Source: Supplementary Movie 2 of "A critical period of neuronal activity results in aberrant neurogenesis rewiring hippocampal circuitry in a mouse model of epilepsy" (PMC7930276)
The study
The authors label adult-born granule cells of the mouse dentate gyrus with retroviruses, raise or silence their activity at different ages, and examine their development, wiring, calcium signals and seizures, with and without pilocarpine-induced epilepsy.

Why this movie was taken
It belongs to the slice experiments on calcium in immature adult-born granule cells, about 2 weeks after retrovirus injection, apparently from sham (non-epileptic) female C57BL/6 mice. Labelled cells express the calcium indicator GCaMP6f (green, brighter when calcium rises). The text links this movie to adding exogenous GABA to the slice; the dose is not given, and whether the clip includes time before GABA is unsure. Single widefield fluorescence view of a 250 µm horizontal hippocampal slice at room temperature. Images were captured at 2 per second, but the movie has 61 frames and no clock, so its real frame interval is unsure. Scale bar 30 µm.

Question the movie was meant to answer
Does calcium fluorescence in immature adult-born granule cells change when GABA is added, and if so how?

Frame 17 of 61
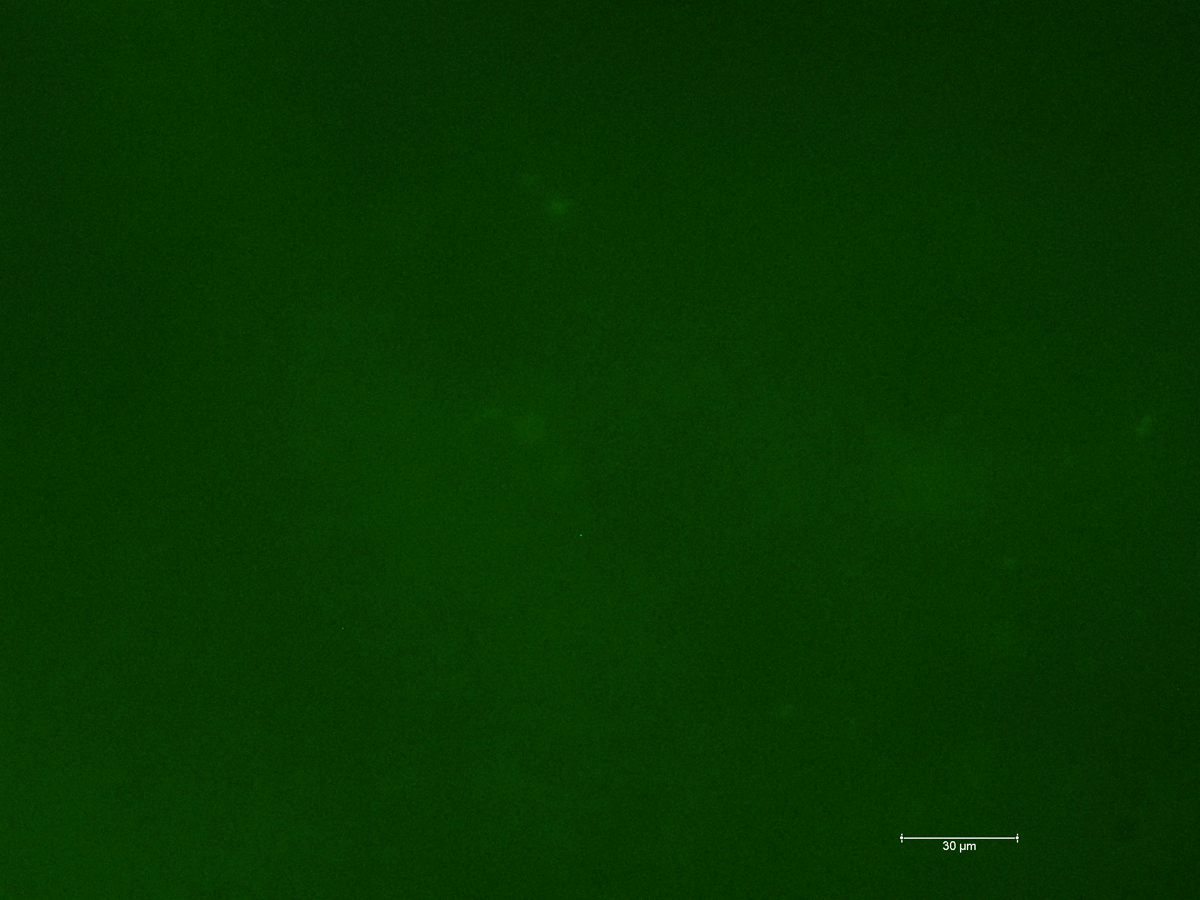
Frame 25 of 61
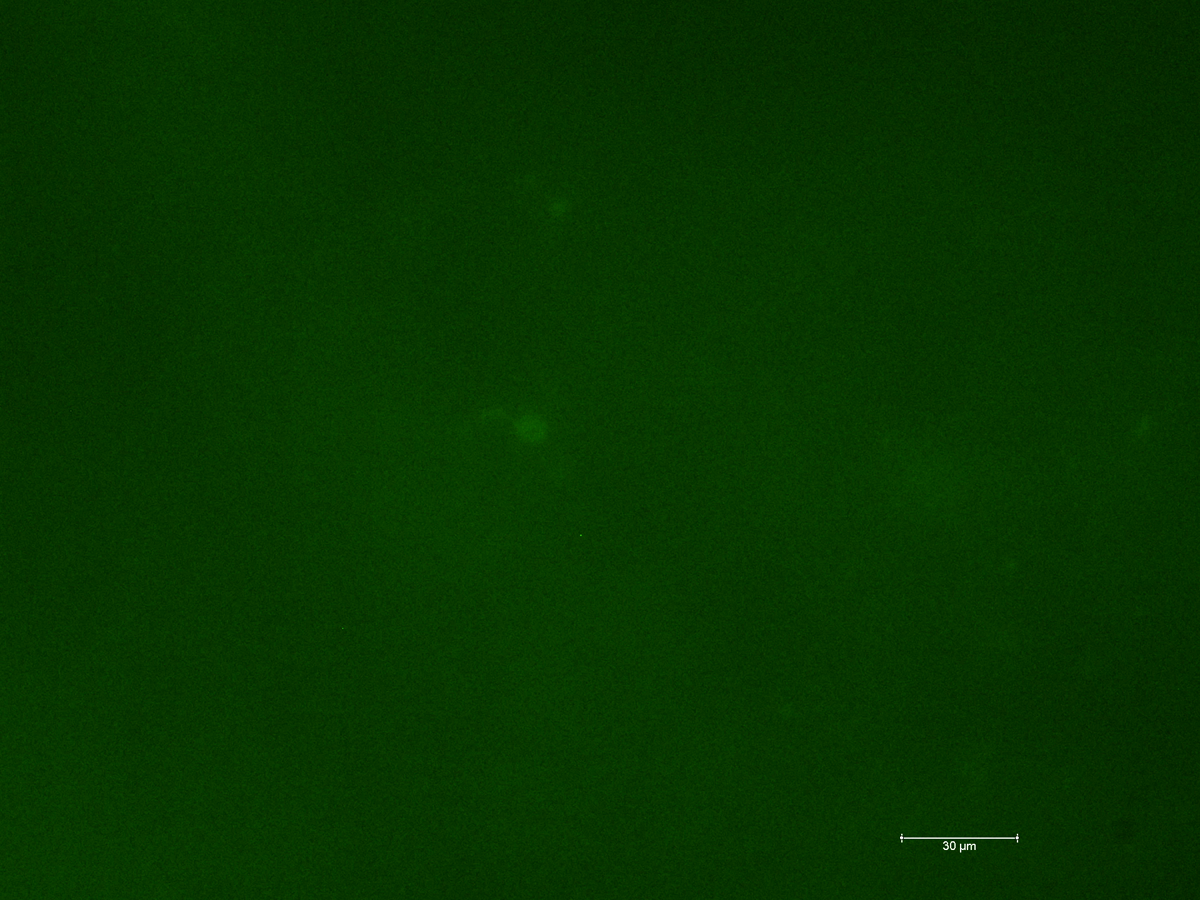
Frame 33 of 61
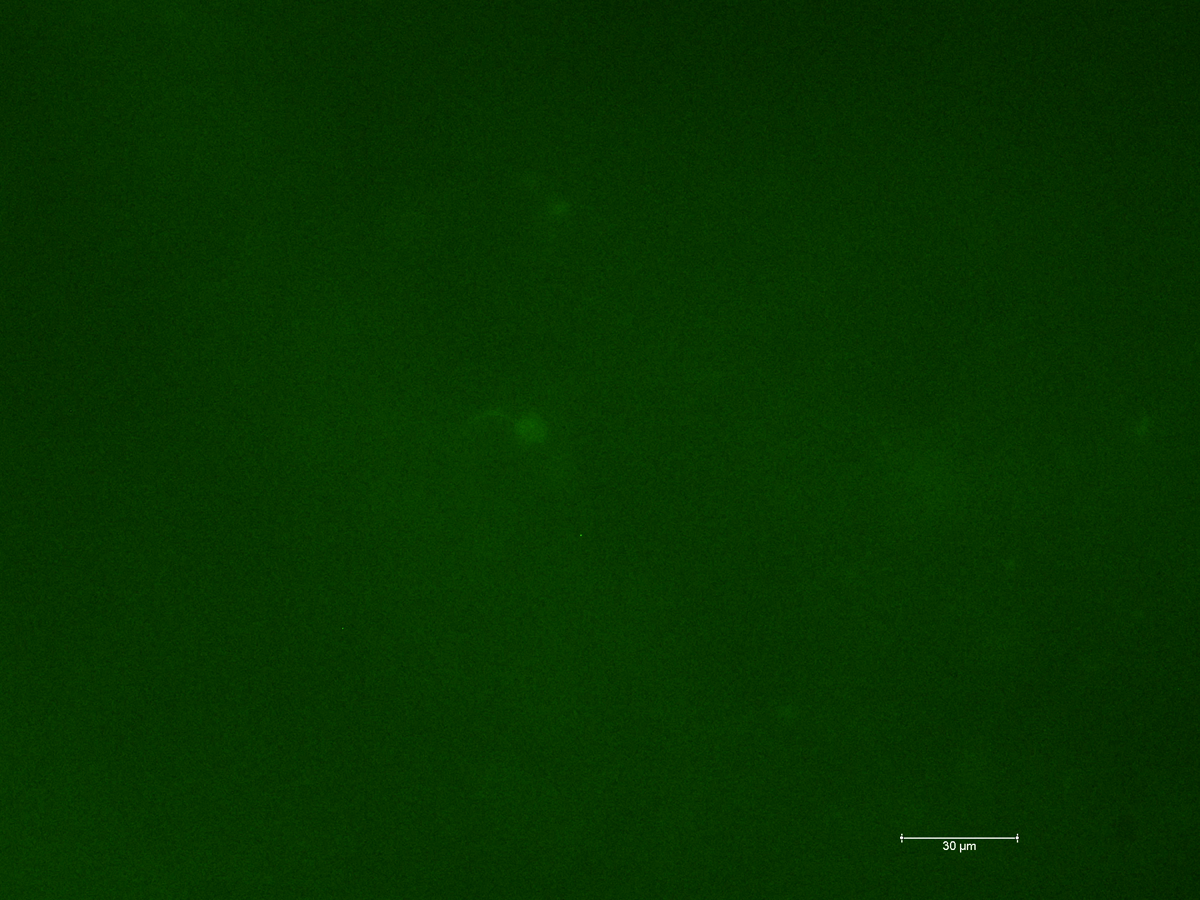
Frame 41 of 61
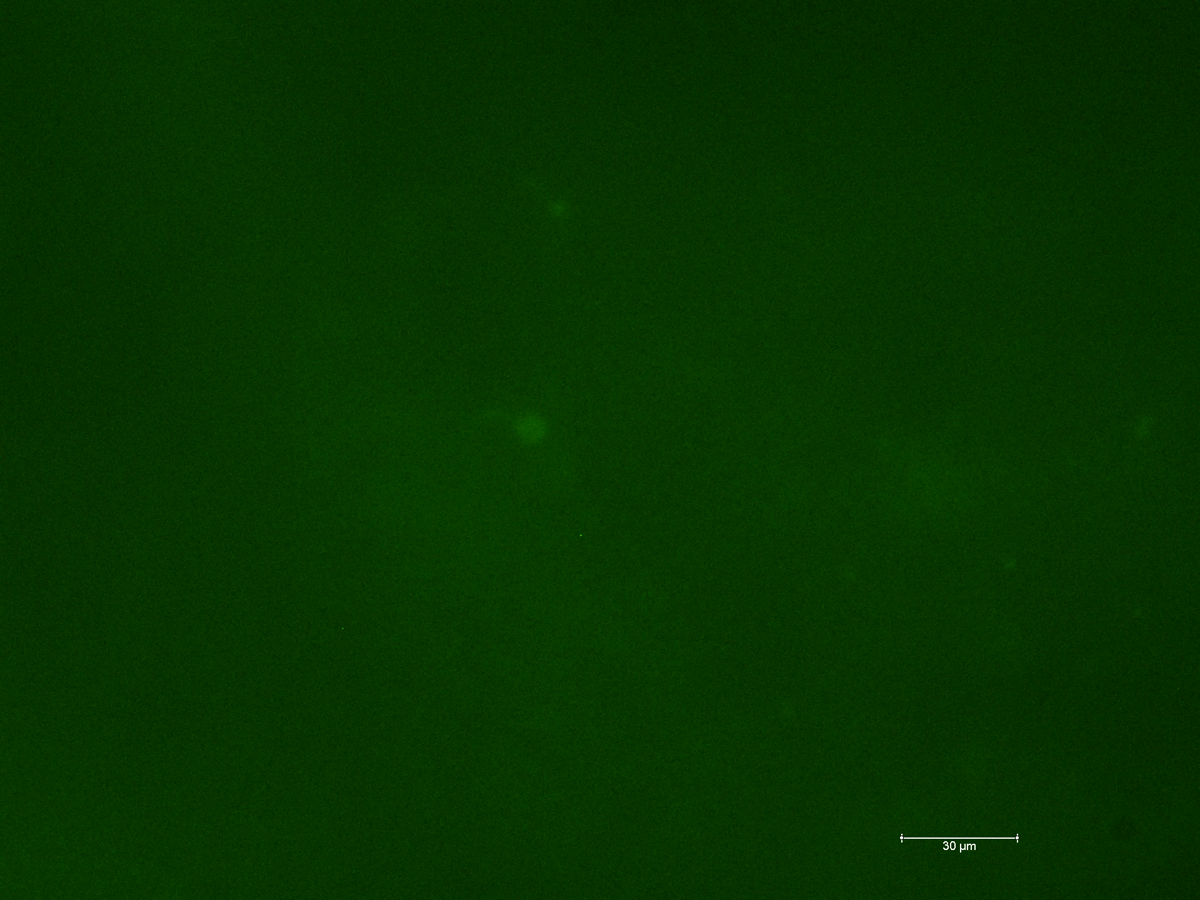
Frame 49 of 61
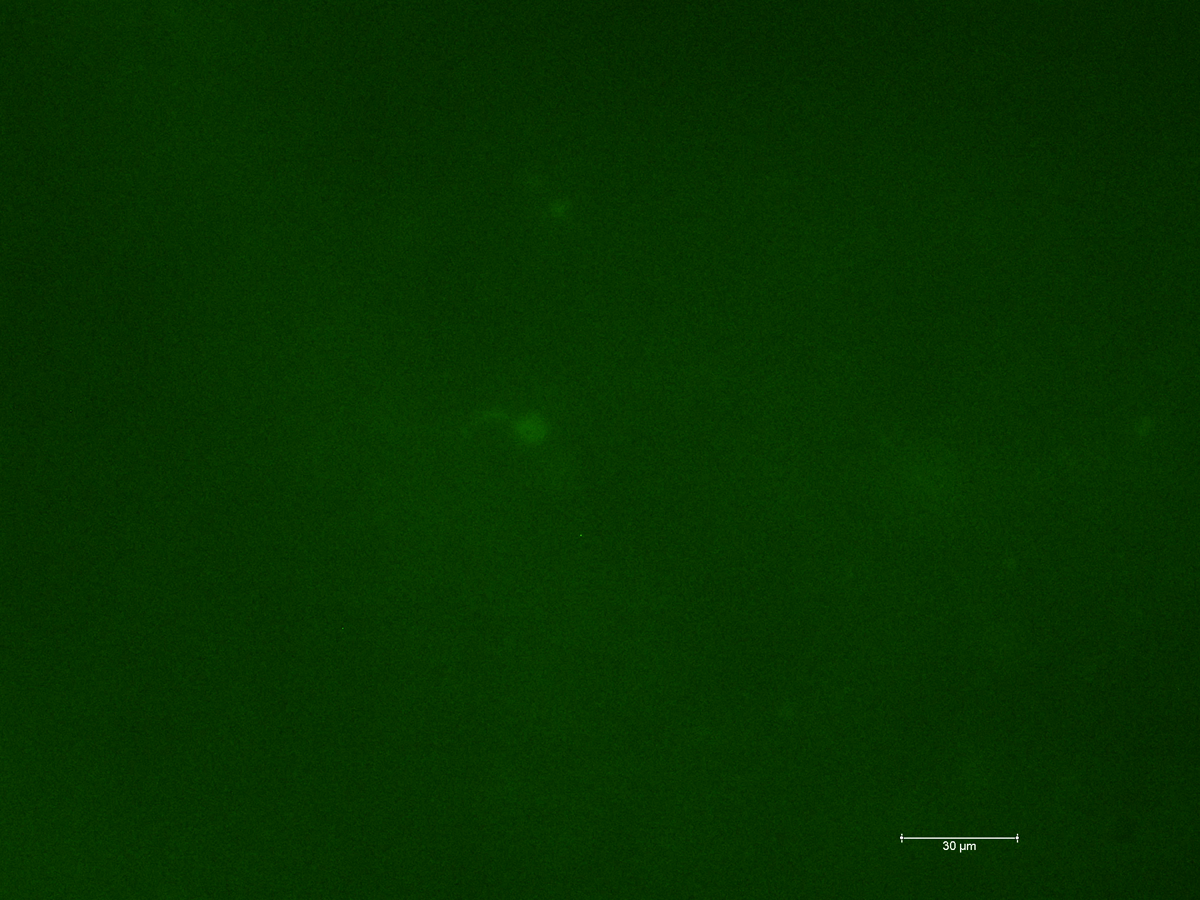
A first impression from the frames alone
Calcium switches to a long-lasting raised state and does not recover within the movie. Seen: the cell is nearly invisible through frame 16, appears at frame 17, is clear by frames 18-19 and is still bright at frame 61, about 22 s later if the 2 per second capture rate applies. My earlier notes on the companion recording of the same cell describe only brief transients there. Known: GABA-A receptors desensitize, chloride loss weakens their driving force, GABA can also shunt, and younger rat granule cells lowered calcium in bath GABA (PMC7084234). Inference: either GABA drives unusually persistent calcium entry at this age, or it tips the cell into a self-sustaining plateau kept by L-type channels, repeated firing or store release. A plateau that outlives the GABA current would be the more novel reading. GABA timing is unmarked and this is one cell, so cause is open.

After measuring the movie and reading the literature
GABA-linked calcium rise lasts, then washes out
One young hippocampal neuron lights up with calcium during the GABA recording and stays bright to the end of the clip, but it is mostly back to rest in the wash recording, and the paper already plots and describes this long, reversible rise.

What is not known comes first. There is no vehicle addition, GABA dose, arrival mark, receptor block of added GABA, or voltage recording, so neither the movie nor the paper's GABA experiment can prove cause or mechanism. This is one cell in one GABA movie.

That cell does what the first reader saw. It is almost invisible for nine frames, gives a weak flicker at frame 10, lights up over frames 17-20 and stays bright to frame 61. Soma signal above its surroundings goes from 0.7 to 19.1 units, reaching 22.1 in the last ten frames; 191 random places changed by at most 0.87. The process rises too, while neighbouring spots do not, so focus, drift and bleaching are poor explanations. The state dips to 72% of its median and creeps upward.

"Does not recover within the movie" is true, but it is set by where the clip stops. Movie 3, the wash recording, shows the same field displaced by 94 pixels. At the matching place the cell averages 1.1 units, with two brief events. Movie 3 is a little less sharp, which may explain up to about a third of the loss but not 94%. It also starts with a brighter field than Movie 2 ends, so the recordings were not continuous.

The paper reports the same thing. Fig. S8b shows a cell of this shape bright in all seven panels from 70 to 130 s and dim at 140 s; S8c shows long raised stretches in at least 4 of 8 cells by eye; S8f gives p = 0.0068 for raised baseline. The text says it returned to normal on washout, and the authors call these "long, sustained responses".

Several facts weaken the link to GABA in this cell. S8b shows it lit at 30, 50 and 60 s of baseline, and again later in wash. Long events without added GABA appear in sham cells, and in the pilocarpine cell of Movie 4, bright in 40 of 59 frames; that cell is bright in 0 of 60 frames of Movie 5 and 3 of 60 of Movie 6, both cited by the paper for bicuculline. The sham baseline cell in Movie 1 shows only short events.

I put a GABA-driven, reversible rise at 72%, a spontaneous long event at 20%, and a plateau outliving GABA at 5%. The last is disfavoured only beyond the nominal 20 s of wash, since clearance was not measured. The opposite sign in rat cells (PMC7084234) is unexplained, but it is a contrast between papers. Nothing is left as new beyond measurements, so interest is low.

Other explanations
1) Spontaneous long event that happened to fall in the GABA recording, about 20%. For: the paper describes sustained events in sham cells without added GABA (Fig. 5b); Movie 4 has one; this cell was active at baseline; n = 1, no vehicle. Against: the sham baseline movie's longest run above half-maximum is 6 of 61 frames (one cell only, different slice), and the n = 8 group effect. 2) Self-sustaining plateau outliving GABA, about 5%. For: abrupt onset, upward creep, no recovery in the clip, still bright at 130 s, nominally 10 s into wash (slow exchange explains it too). Against: dim by 140 s in S8b and near rest in Movie 3. This argues only against persistence beyond the nominal 20 s of wash, because actual GABA clearance was not measured. 3) Focus, drift, compression or display artefact, about 2%. Against: only the cell and its process change. 4) Response to adding fluid, about 1%. For: no vehicle control, and the field moved 94 px between movies. Against: adding ACSF at wash went with lower signal.

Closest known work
PMC7930276 (opened) is the nearest: the source, same recording and same long reversible rise; nothing is left as new except frame-by-frame numbers and the weak frame-10 event. PMC7084234 (opened): adult rat very immature granule cells; 10 uM bath GABA depolarized by about 8 mV yet lowered calcium (F/F0 0.99 to 0.92, n = 6) and recovered on wash. Same: bath GABA on adult-born granule cells, reversible. Differs: species, maturity, dye, whole-cell dialysis, opposite sign. PMC3924035 (opened): newborn granule cells, low-threshold calcium spikes, depolarizing GABA; no bath-GABA plateau in the passages read. PMC3158756 (abstract only): GABA-A agonist raises calcium in cultured immature hippocampal neurons; duration not checked.

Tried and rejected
Focus, drift, bleaching, repeated frames and display jumps. Random-spot control. Refocusing as the cause of the dim cell in Movie 3: cell width unchanged, reference spots partly kept; it may explain up to about a third of the loss. My first reading of Movie 5 used a maximum-variance place on background and is withdrawn; the cell was re-measured after registration. Movie 1 drifts by about 3 px, so its events were rechecked with a local peak, which still shows them. Movie timing could not be read: only PNG frames are present. Literature searches found nothing nearer than the source.

